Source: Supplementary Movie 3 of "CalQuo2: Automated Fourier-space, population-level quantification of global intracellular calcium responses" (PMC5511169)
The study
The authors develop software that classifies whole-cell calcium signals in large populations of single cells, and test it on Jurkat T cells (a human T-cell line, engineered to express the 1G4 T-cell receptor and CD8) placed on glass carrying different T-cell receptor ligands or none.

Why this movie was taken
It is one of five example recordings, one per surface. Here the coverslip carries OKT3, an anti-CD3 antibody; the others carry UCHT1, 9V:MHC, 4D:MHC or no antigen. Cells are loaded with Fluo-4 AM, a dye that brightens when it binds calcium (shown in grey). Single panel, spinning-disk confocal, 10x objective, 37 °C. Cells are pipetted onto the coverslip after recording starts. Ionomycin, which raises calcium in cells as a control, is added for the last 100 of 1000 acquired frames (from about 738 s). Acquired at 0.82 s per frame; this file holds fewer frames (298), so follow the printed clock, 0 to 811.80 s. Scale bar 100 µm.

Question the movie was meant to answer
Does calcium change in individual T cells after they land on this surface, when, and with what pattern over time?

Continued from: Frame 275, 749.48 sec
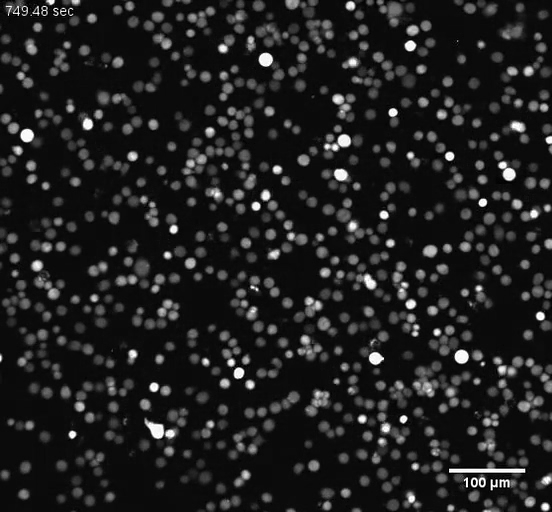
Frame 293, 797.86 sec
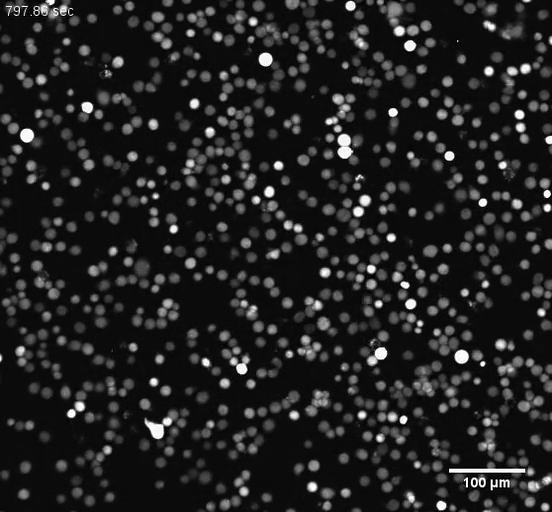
The settled T cells hold the calcium level ionomycin gave them: most keep nearly the same intermediate Fluo-4 in place for another 48 s, at about 2.3–2.4 times their level just before the addition, with no second shared rise. What looked like a pause at 749.5 s is therefore a genuine plateau, unlike the brief late OKT3 transients. Ionophore entry, probably joined by store-operated Orai1 entry, must be roughly balancing the pumps. Because the dye isn't calibrated, similar levels need not mean equal calcium.

The balance isn't identical in every cell. A large, fairly bright cell right of centre fades gradually in place, and a few smaller ones also soften, through stronger clearance or dye loss. The clearest loss is in a large saturated cell near the right edge: intact at 749.5 s, it is dimming and ragged at 751.9 s and only a grainy remnant by 755–758 s, at the same spot and nearly the same width. This looks like membrane rupture with loss of Fluo-4, so this already swollen cell probably could not survive the ionomycin addition, whether through calcium overload or mechanical stress.

New bright cells still mostly reflect transport. A large saturated cell in the upper centre drifts until it touches another, and grainy, probably dying cells move through the field.

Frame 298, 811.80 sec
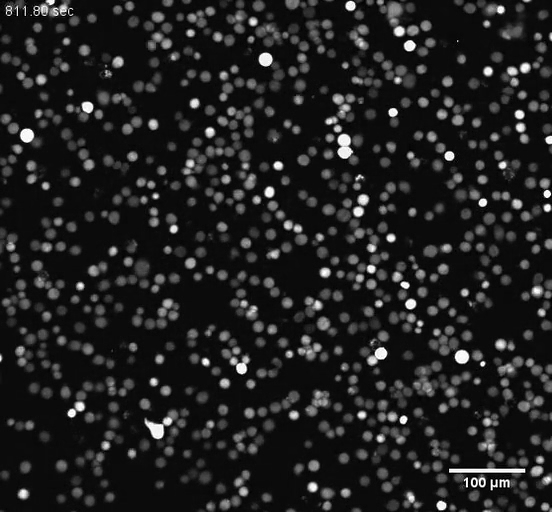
The settled T cells still hold their ionomycin-driven calcium plateau as the recording ends: across these 14 s nearly all keep almost the same intermediate Fluo-4 level in place, about 2.3 times their level before the addition. The plateau has now lasted about 65 s, outlasting most of the late transients, so entry through ionophore and probably Orai1 still balances the pumps.

One spot near the lower left corner turns from intermediate to bright by about 806 s, but this is not a calcium rise: a loose object drifts up beside the settled cell one frame earlier and then sits on top of it, so their signals add. Grainy, probably dying cells keep drifting past, so other local changes mostly reflect transport.

Taken together, OKT3 contact was followed by staggered rises that mostly decayed within minutes, then sparse transients. The ionomycin rise shows that this quiet phase was not simply lost dye. In the companion no-antigen recording far fewer cells are raised at the same early time, so the early wave is probably due largely to OKT3, whereas the late brief spikes occur there too.

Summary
Jurkat T cells land on OKT3, which grips CD3. From other work, this activates Lck, ZAP-70 and PLCγ1, so IP3 empties calcium stores and Orai1 channels open; pumps then restore calcium. The movie shows only Fluo-4, so those steps are inferred.

Delivered cells arrive from about 19 s, and delivery continues past 140 s. The first convincing rise in place comes by 27 s. Between about 57 and 125 s many settled cells switch on one by one, often within a few seconds, and then hold or decline; crowded cells in a compact cluster respond later, from about 120 s. The population signal peaks near 131 s. Declines clearly outnumber onsets by 193 s, and by about 340 s most cells are dim, with only scattered transients of about a minute or less, often repeats in the same cell. Ionomycin brightens nearly all settled cells together by 747 s, roughly twofold, and the level holds to 811.8 s. The dim cells therefore kept responsive dye, although some dye loss or bleaching can't be excluded. A few cells stay saturated, and one of these appears to rupture just after ionomycin.

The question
Calcium does change in individual cells after landing. Onsets are staggered, mostly in the first two to three minutes, as the 57–62, 70–74 and 79–125 s frames show. At about 142 s roughly two thirds of tracked settled cells exceed half their own later ionomycin rise, falling to 8% by 338 s. The main response usually lasts from tens of seconds to a few minutes. Many cells then rise again: after 193 s about half of tracked cells make at least one further rise and about 15% make two or more, typically some 120 s apart. A few repeat at fairly even spacing of about 100 s with small amplitude, but there is no sustained, regular oscillation across the population.

The no-antigen recording shows what is probably OKT3-driven. At about 142 s only 17% of its cells reach the same mark, and never more than about 23%. Brief, repeated single-cell spikes are common there to the end, and commoner than here, so the late spikes cannot be credited to OKT3. This matches published Jurkat work, in which 88.5% of cells on anti-CD3 but 5.5% on a non-activating antibody gave sharp, sustained calcium patterns (PMC3893272). It is still one recording per surface. Prolonged delivery, drift and focus also hide many landing times, so delay from contact to rise is answered only partly.

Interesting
1. Some cells move opposite to the population. A tailed cell in the lower left is moderate at 193 s but saturated by about 340 s, and a large round cell near the left edge also brightens slowly. This could be injury or sustained Orai1 entry. One other saturated cell, near the right edge, loses its dye in place at 750–758 s, which favours a damaged state for at least that cell. A viability dye and an Orai1 blocker could separate these.

2. Ionomycin leaves about 70% of settled cells dimmer than their own earlier OKT3 peak. Dye loss, bleaching or limited ionophore could explain this. I am fairly sure of the difference, but not its cause. Ratiometric dye and an ionomycin dose series would test it.

3. The large cell left of centre rises at about 123 and 235 s, then weakly near 385 and 484 s, returning to dark each time. Stores may refill between rounds while signalling runs down. I am confident of the four rises, less so of the mechanism, since spontaneous spiking occurs without antigen too; imaging store calcium, with Orai1 or PLC inhibition after the first rise, would test it.

